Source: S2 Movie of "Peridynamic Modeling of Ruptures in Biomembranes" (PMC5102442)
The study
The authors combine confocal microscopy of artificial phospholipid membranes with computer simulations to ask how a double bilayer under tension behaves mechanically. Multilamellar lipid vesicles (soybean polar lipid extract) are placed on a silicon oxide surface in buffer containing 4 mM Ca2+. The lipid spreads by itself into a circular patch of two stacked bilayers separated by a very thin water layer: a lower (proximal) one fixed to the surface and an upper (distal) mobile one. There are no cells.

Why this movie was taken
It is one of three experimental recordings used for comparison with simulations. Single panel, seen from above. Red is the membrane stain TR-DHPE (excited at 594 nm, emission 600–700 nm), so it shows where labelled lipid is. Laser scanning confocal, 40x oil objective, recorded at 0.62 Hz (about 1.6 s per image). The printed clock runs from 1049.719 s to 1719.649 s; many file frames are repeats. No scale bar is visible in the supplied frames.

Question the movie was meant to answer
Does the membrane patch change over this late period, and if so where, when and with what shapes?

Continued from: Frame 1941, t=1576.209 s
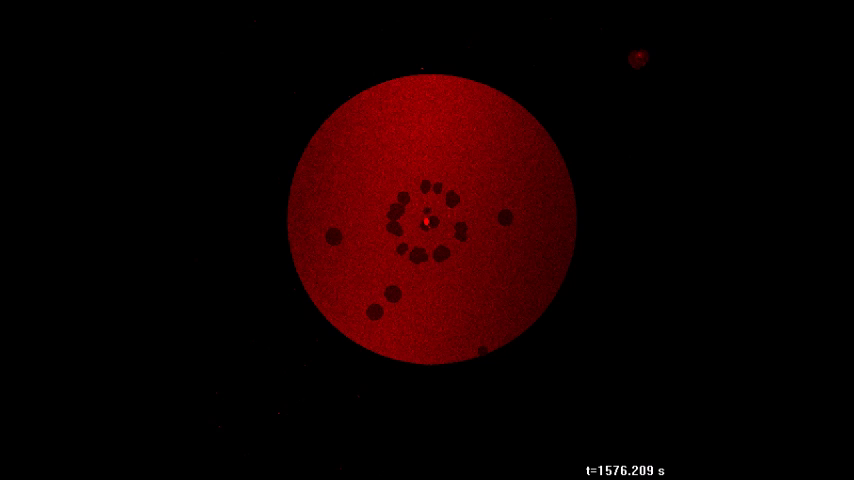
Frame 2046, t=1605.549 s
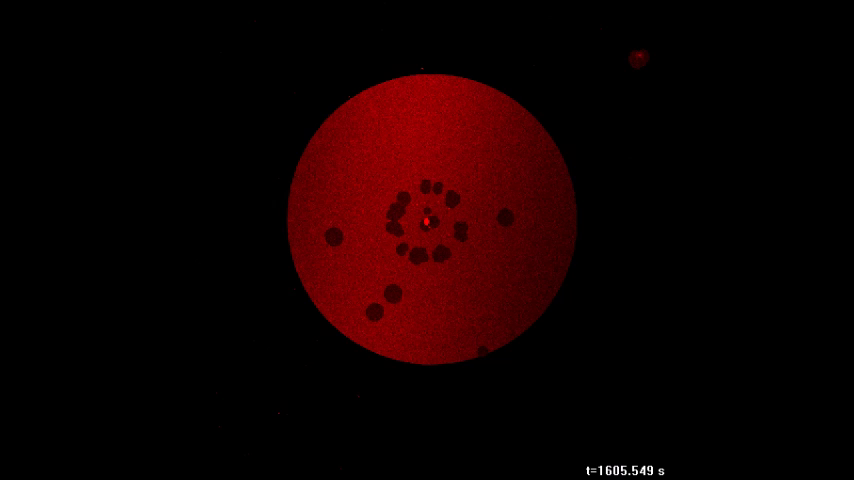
The distal sheet keeps giving up tension through slow widening of its existing pores. The large isolated ones gain about 15–19% in area over these 29 s, with no sudden jump and no clear new pore. Their edges retreat at the same speed as before, so the driving tension is not visibly running down.

In the ring, openings broaden by about 13% and keep their lobes and waists. On the far-pore side, a further membrane strip gives way: the opening above the already joined pair connects to it by about 1591–1606 s, leaving a chain of three with narrow necks. A strip thinner than the resolution cannot be excluded, but the signal there is as low as inside the pores.

The pore near the rim now lies almost against the edge, with any remaining distal strip too thin to resolve. The patch outline there is not notched, which fits proximal bilayer still adhering underneath. Beside the vesicle, the newer hole widens slowly while the older one and the lump stay unchanged. The rim creeps outward by just under 0.1% of the radius, so with the lump constant its lipid probably comes from the widening pores.

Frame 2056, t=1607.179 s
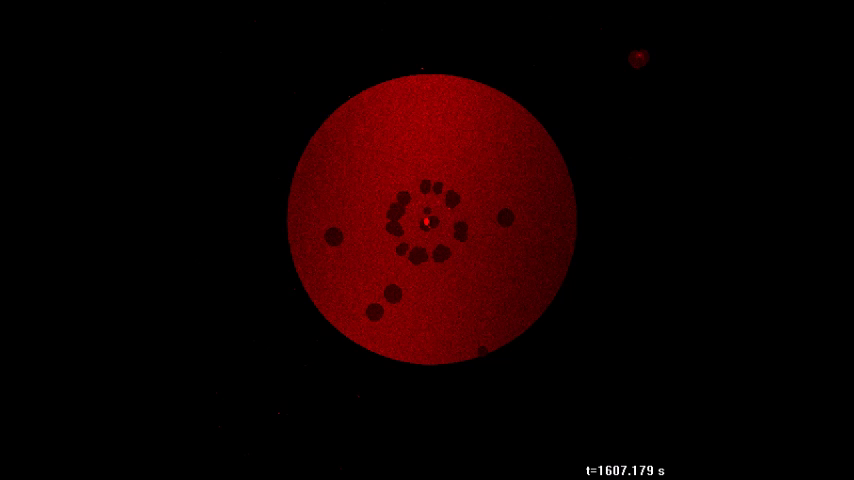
The double bilayer does not measurably change over this single 1.6 s step: no pore opens, reseals or tears outward, and the rim and vesicle lump stay put. At the recent pace, the large isolated pores would gain only about 1% in area, too little to resolve, so slow widening may well continue unseen.

The most informative place is the far-pore side of the ring, where three openings now connect through narrow necks. The necks keep their width within frame-to-frame flicker: the membrane cusps beside them do not snap back. Drag against the proximal bilayer, or pinning, probably keeps such sharply curved edges from retracting abruptly.

The TR-DHPE signal falls smoothly on the far-pore flank, without an edge, again probably through uneven imaging rather than loss of membrane.

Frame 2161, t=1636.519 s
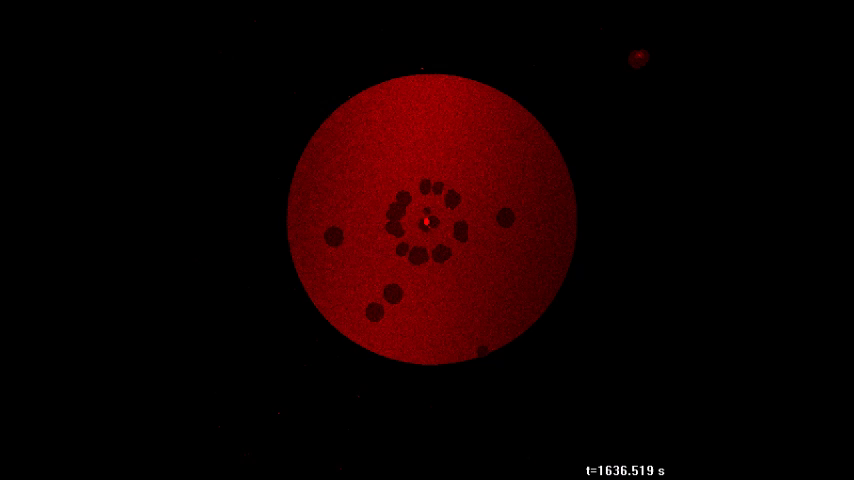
The distal sheet still relaxes by slow edge motion, and line tension is now reshaping an opening in the ring. The merged pair on the flank opposite the far pore loses much of its remaining waist, which goes from about four-fifths to nine-tenths of the width of the lobes, gradually rather than in one step. The inward-pointing cusps of membrane retract, leaving an elongated opening with a shallow notch. Rounding after this merger has so far taken more than two minutes, probably because retracting lipid drags against the proximal bilayer.

The three connected openings on the far-pore side keep their lobes while their necks widen, and the strips between other neighbours narrow further without clearly breaking.

The large isolated pores widen by about 15–17% in area, at the same edge speed as before, so tension shows no sign of running down. No new pore opens. The newer hole beside the vesicle keeps widening while the older one and the lump do not change, and the rim creeps outward by about 0.1% of the radius.

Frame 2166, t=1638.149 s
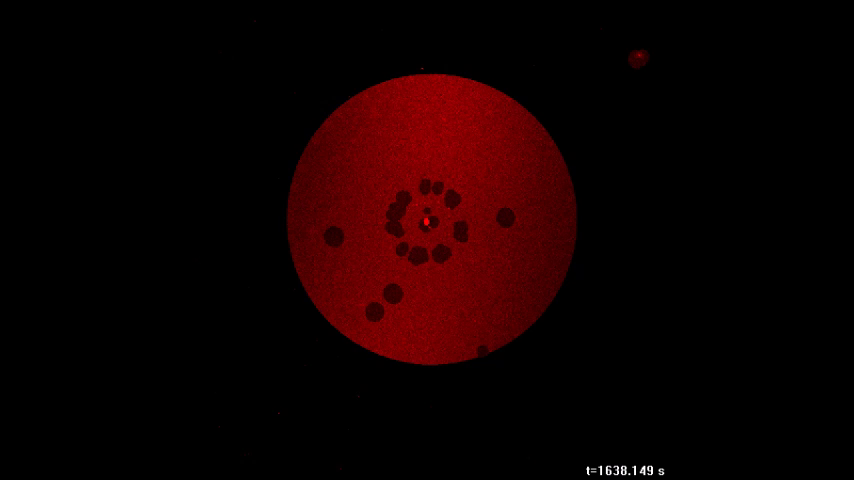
The double bilayer does not measurably change over this single 1.6 s step: no pore opens, reseals or tears outward, and the rim and vesicle lump stay put. The large isolated pores would gain about 1% in area at their recent pace, so slow widening could continue unseen.

The merged opening opposite the far pore shows its shallow notch slightly more clearly, on the outer side and perhaps on the inner one. Line tension would not re-form a waist, so the difference is probably flicker; rounding there is still unfinished, and some pinning remains possible. The three connected openings on the far-pore side keep their lobes and necks, and no further strip breaks.

TR-DHPE signal falls on the far-pore flank and rises opposite, smoothly and too fast for lipid transport across the patch, so uneven imaging again explains it better than membrane loss.

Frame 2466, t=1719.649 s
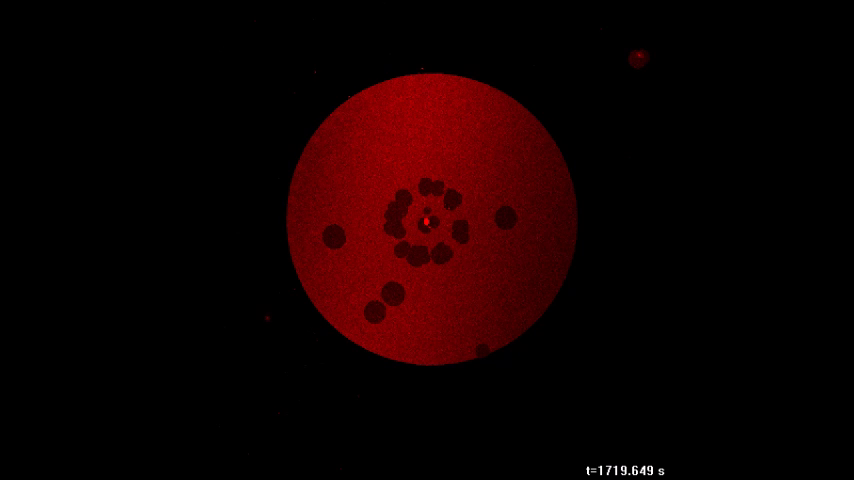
Membrane strips in the ring give way slowly as the distal sheet keeps shedding tension. The pair of openings on the ring's upper side joins by about 1660 s. Two of the lower ones, toward the far-pore side, join around 1690 s. Both mergers keep waists, so line tension has not yet rounded them against drag or pinning. The opening opposite the far pore keeps only a shallow notch, while some neighbours remain separate.

The large isolated pores stay nearly round and gain roughly 35–45% in area over 81 s, their edges moving about as fast as before, so the driving tension is not visibly exhausted. Their centres hardly move, as expected if the opening sites are anchored. The newer hole beside the vesicle keeps widening until it nearly matches the older one, which does not grow. No new pore clearly opens.

The rim advances evenly by about 0.3% in radius, faster than at any time since it stalled. The newly opened area, about 1.8% of the patch, exceeds the roughly 1.3% that this advance needs if its lipid feeds both layers, while the vesicle lump does not shrink. Adhesion is therefore probably drawing lipid from the widening pores. By the end, the sheet has opened into many compact pores, with no large runaway rupture.

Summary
A multilamellar vesicle feeds a flat double bilayer. Adhesion to silicon oxide pulls lipid outward, the distal sheet probably rolls under at the rim, and drag and limited supply raise its tension. From 1049.7 to about 1160 s the patch stayed whole and crept outward evenly, gaining about 3% in radius, while the vesicle lump shrank from about 1105 s. At 1169–1185 s a hole opened as one flank of the lump thinned, and by about 1200 s spreading had almost stopped. From about 1220 s isolated pores opened, the first two at faint marks present from the start, and ring spots widened clearly from about 1300 s. Four isolated pores then grew slowly and stayed nearly round, while ring openings merged into lobed shapes. The rim restarted as the pores grew, gaining about 1% in radius after 1328 s with the vesicle lump constant, so the pores probably supplied the lipid. By 1719.6 s openings covered about 7% of the patch, without a runaway tear. Tension, line tension and friction best explain this, but none was measured.

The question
The movie answers clearly that the patch changes, and where, when and in what shapes. At 1049.7 and 1160.6 s the sheet is nearly whole. By 1328.4 s a round hole lies beside the vesicle, the ring is opening at about a quarter of the patch radius, and isolated pores sit outside it. At 1576.2 s these are larger, a pore near the rim is distinct, a second hole flanks the vesicle, and ring openings have begun to join. At 1719.6 s isolated pores are nearly round, ring openings are joined and lobed, and some membrane strips remain. This is a slow mode: in a companion recording (S1) a lobed tear spreads across most of the patch in about half a minute. The cause is answered only partly: persistent TR-DHPE signal inside the openings fits intact proximal bilayer, but the movie measures neither tension, friction nor Ca2+ pinning.

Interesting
1. The isolated pores widen at a nearly constant edge speed between 1328 and 1719 s, and the four largest end at similar sizes despite different starts. Tension and drag may stay balanced as they grow. The trend is fairly certain, the cause uncertain. Tracking radii at several Ca2+ levels, or after chelation, would test it.

2. Rim creep falls more than a hundredfold as the vesicle lump thins, then speeds up again as the pores widen. The freed distal lipid is enough for the new area in both layers. The timing is certain; that pore lipid reaches the rim is inferred. Photobleaching a spot between a pore and the rim would show whether lipid flows outward.

3. Ring openings and two isolated pores grow from spots or faint marks present at the start, which stayed put while the sheet spread. These may be pinning sites or substrate defects, and the ring may trace the vesicle's original footprint. Location is certain, origin unknown. Recording from first contact and labelling the two bilayers differently would test it. Beside the vesicle, the first hole stops growing at about 1300 s, yet a second one opens on the lump's other flank from about 1400 s and nearly matches it by the end, so the ring pores do not simply shield the centre from tension.

